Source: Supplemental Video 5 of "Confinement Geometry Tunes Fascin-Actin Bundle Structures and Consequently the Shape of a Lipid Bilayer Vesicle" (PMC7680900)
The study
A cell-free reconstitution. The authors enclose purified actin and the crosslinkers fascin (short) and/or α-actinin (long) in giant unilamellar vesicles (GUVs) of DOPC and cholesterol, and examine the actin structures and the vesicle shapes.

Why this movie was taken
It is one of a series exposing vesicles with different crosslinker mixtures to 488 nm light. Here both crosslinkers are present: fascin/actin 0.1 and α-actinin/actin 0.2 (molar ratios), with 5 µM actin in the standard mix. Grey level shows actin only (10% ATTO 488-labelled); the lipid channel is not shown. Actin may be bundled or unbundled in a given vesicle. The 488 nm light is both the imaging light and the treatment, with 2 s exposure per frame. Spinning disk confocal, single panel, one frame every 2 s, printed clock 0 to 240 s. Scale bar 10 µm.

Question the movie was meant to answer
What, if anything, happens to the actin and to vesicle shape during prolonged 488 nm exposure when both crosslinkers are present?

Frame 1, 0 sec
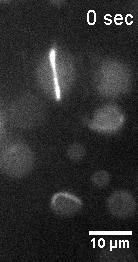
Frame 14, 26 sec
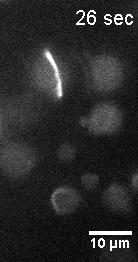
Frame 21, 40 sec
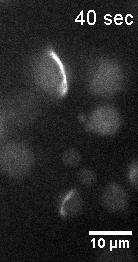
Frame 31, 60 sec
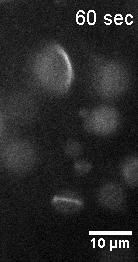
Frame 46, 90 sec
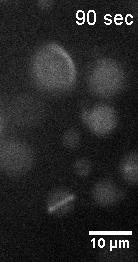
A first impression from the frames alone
The long bundle bows and moves to the wall before it loses brightness. The frames show the bundle nearly straight to about 14 s, bowing from about 16 s and following the wall by 40-48 s while still bright and continuous. It dims sharply only at 54-60 s. Established mechanics: a bundle spanning a vesicle bears compression and bends if its effective stiffness falls or the membrane load rises. Inference: loss of crosslink coupling could soften the bundle before filaments separate, giving a mechanical stage before the visible one. Rising tension, or an already curved bundle rotating into view, would look similar.

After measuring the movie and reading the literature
Bundle bends to the wall, or rolls sideways
In one artificial vesicle, a rod of actin filaments goes from straight to curved along the wall about half a minute before it visibly fades under blue light, but one focal plane and overexposed pixels cannot show whether the rod softened or an already bent rod simply rolled into view.

What the claim needs first: 3D shape, stiffness, membrane tension and an unexposed control. None exists in these files, so a softening stage is untested. What follows rests on one bundle in one vesicle; the only comparable bundle, in Video 3, does not repeat it (0 of 1; it is curved from the start and frays).

The shape change is real in the image. Deflection is around zero until 14 s, 0.5 µm at 16 s, 1.4 µm at 34 s and 1.6 µm at 52 s, while the distance to the right wall falls from 4.8 to 1.4 µm. The visible brightness step comes at 52-54 s.

The brightness half is weaker. About half or more of the ridge pixels are at the top of the grey scale until 36 s, and a third still are at 52 s, so filaments could leave unseen. The slow fall to 48 s is about what bleaching of neighbours gives; unsaturated flanks show no clear loss, but are noisy. The step is not clean disassembly either: the bundle brightens again at 56-58 s and 84-98 s, which points to rotation or focus.

Does the bundle bend, or does a bent bundle roll into view? A small vesicle in the same movie goes from wall-following arc to straight line across the middle with nearly the same chord, most simply by rotation. The large bundle's deflection and sideways offset stay proportional through zero (r = 0.98), as rolling predicts. Yet rolling keeps the chord constant, and it falls from 12.15 to 11.0 µm by 40-52 s; planar bending alone predicts 11.7. The outline's long axis shortens from 14.4 to 13.1 µm by 42 s and ends near 10.3 µm, almost round; a straight 12 µm bundle cannot fit there. Some true bending with roll and tilt is slightly more likely (55%) than projection alone (40%). This is inference.

If it bends, the cause stays open: lost crosslinks, severed filaments hidden by saturation, or greater membrane load. Light-excited fluorophores are reported to sever actin, and photodamage relaxes actin-shaped vesicles. Against a general softening stage, Fig. 1 shows a fascin-only vesicle already round while its bundles are bright and mostly straight.

The source paper shows this vesicle in Supplementary Fig. 3d, straight at 0 s and curved at 60 s, and discusses soft bundles bending around the membrane, but never the order. It is a published but undiscussed sequence with an undecided mechanism.

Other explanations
Is it real bending or projection?
1. Already bowed bundle rolling and tilting into view: ~40%. For: small vesicle in the same movie goes from wall arc (sagitta/chord 0.25-0.40 at 0-36 s) to straight line across the middle (mostly 0.01-0.06 at 60-96 s) with chord ~6 to ~7 µm, most simply rotation, though straightening is not excluded. Deflection and lateral offset r = 0.98, slope 0.55, intercept -0.04 µm, though bending towards a wall gives a similar relation. Deflection changes sign in the first 14 s. Dimming with recovery fits defocus. Against: chord falls ~10% and the outline ends permanently rounder; roll alone gives neither. Tilt of ~25 deg would put the ends ±2.6 µm out of plane; the lower end does dim early, the upper less.
If some bending is real (~55%), its cause, splitting that share:
2. Crosslink loss softening the bundle before filaments leave: ~15%. For: curvature precedes visible loss. Against: no stiffness readout; Fig. 1 and Video 1 show bundles staying mostly straight while vesicles round (other mix).
3. Fewer or severed filaments hidden by clipping, so bending and disassembly are one process: ~25%. For: severing by light-excited fluorophores is reported. Against: unsaturated flanks show no clear loss before 52 s, though noisy.
4. Greater membrane load on an unchanged bundle: ~15%. Not testable without membrane data.
5. Drift, splice or duplicate frames: <3%.

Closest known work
Nearest: PMC7680900 (source, opened). Supplementary Fig. 3d displays the straight-to-curved sequence; text relates bundle softness to bending around the wall. Left as new: only the stated order (bowing before visible dimming), in one vesicle.
PMC8050101 (Litschel 2021, passages opened): deformed actin vesicles relax in shape when higher laser power depolymerises actin by photodamage; unbound fascin bundles straight, membrane-bound ones follow wall curvature. No bowing before fading in the passages read.
PMC8478941 (same lab, fascin + α-actinin in GUVs, passages opened): bundle position explained by minimising bending against membrane resistance; steady state in the passages read.
PMC11957145 (passages opened): light on fluorophores makes ROS that sever actin filaments; brightfield confirms bundle loss. Bulk, not vesicles; severing, not crosslink loss.
PMC5860748 and PMC9490347: abstracts only, not opened.

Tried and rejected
First bundle tracer (principal-axis profiles) failed and was discarded; replaced by a ridge-path tracer checked by overlay. Left-edge sharpness as a test of whether the first frames were focused above the equator: 1.2-2.6 µm and noisy, no verdict. The unopened outline is corrupted in some frames by merging with a neighbour (~20 µm); only the opened outline is used. Small-vesicle fits at 40, 64 and 100-104 s caught fragments and are ignored. Stage drift as cause of the 52-54 s step rejected. Searches for bundle buckling in vesicles under light found no direct report; the search covers titles and abstracts only.

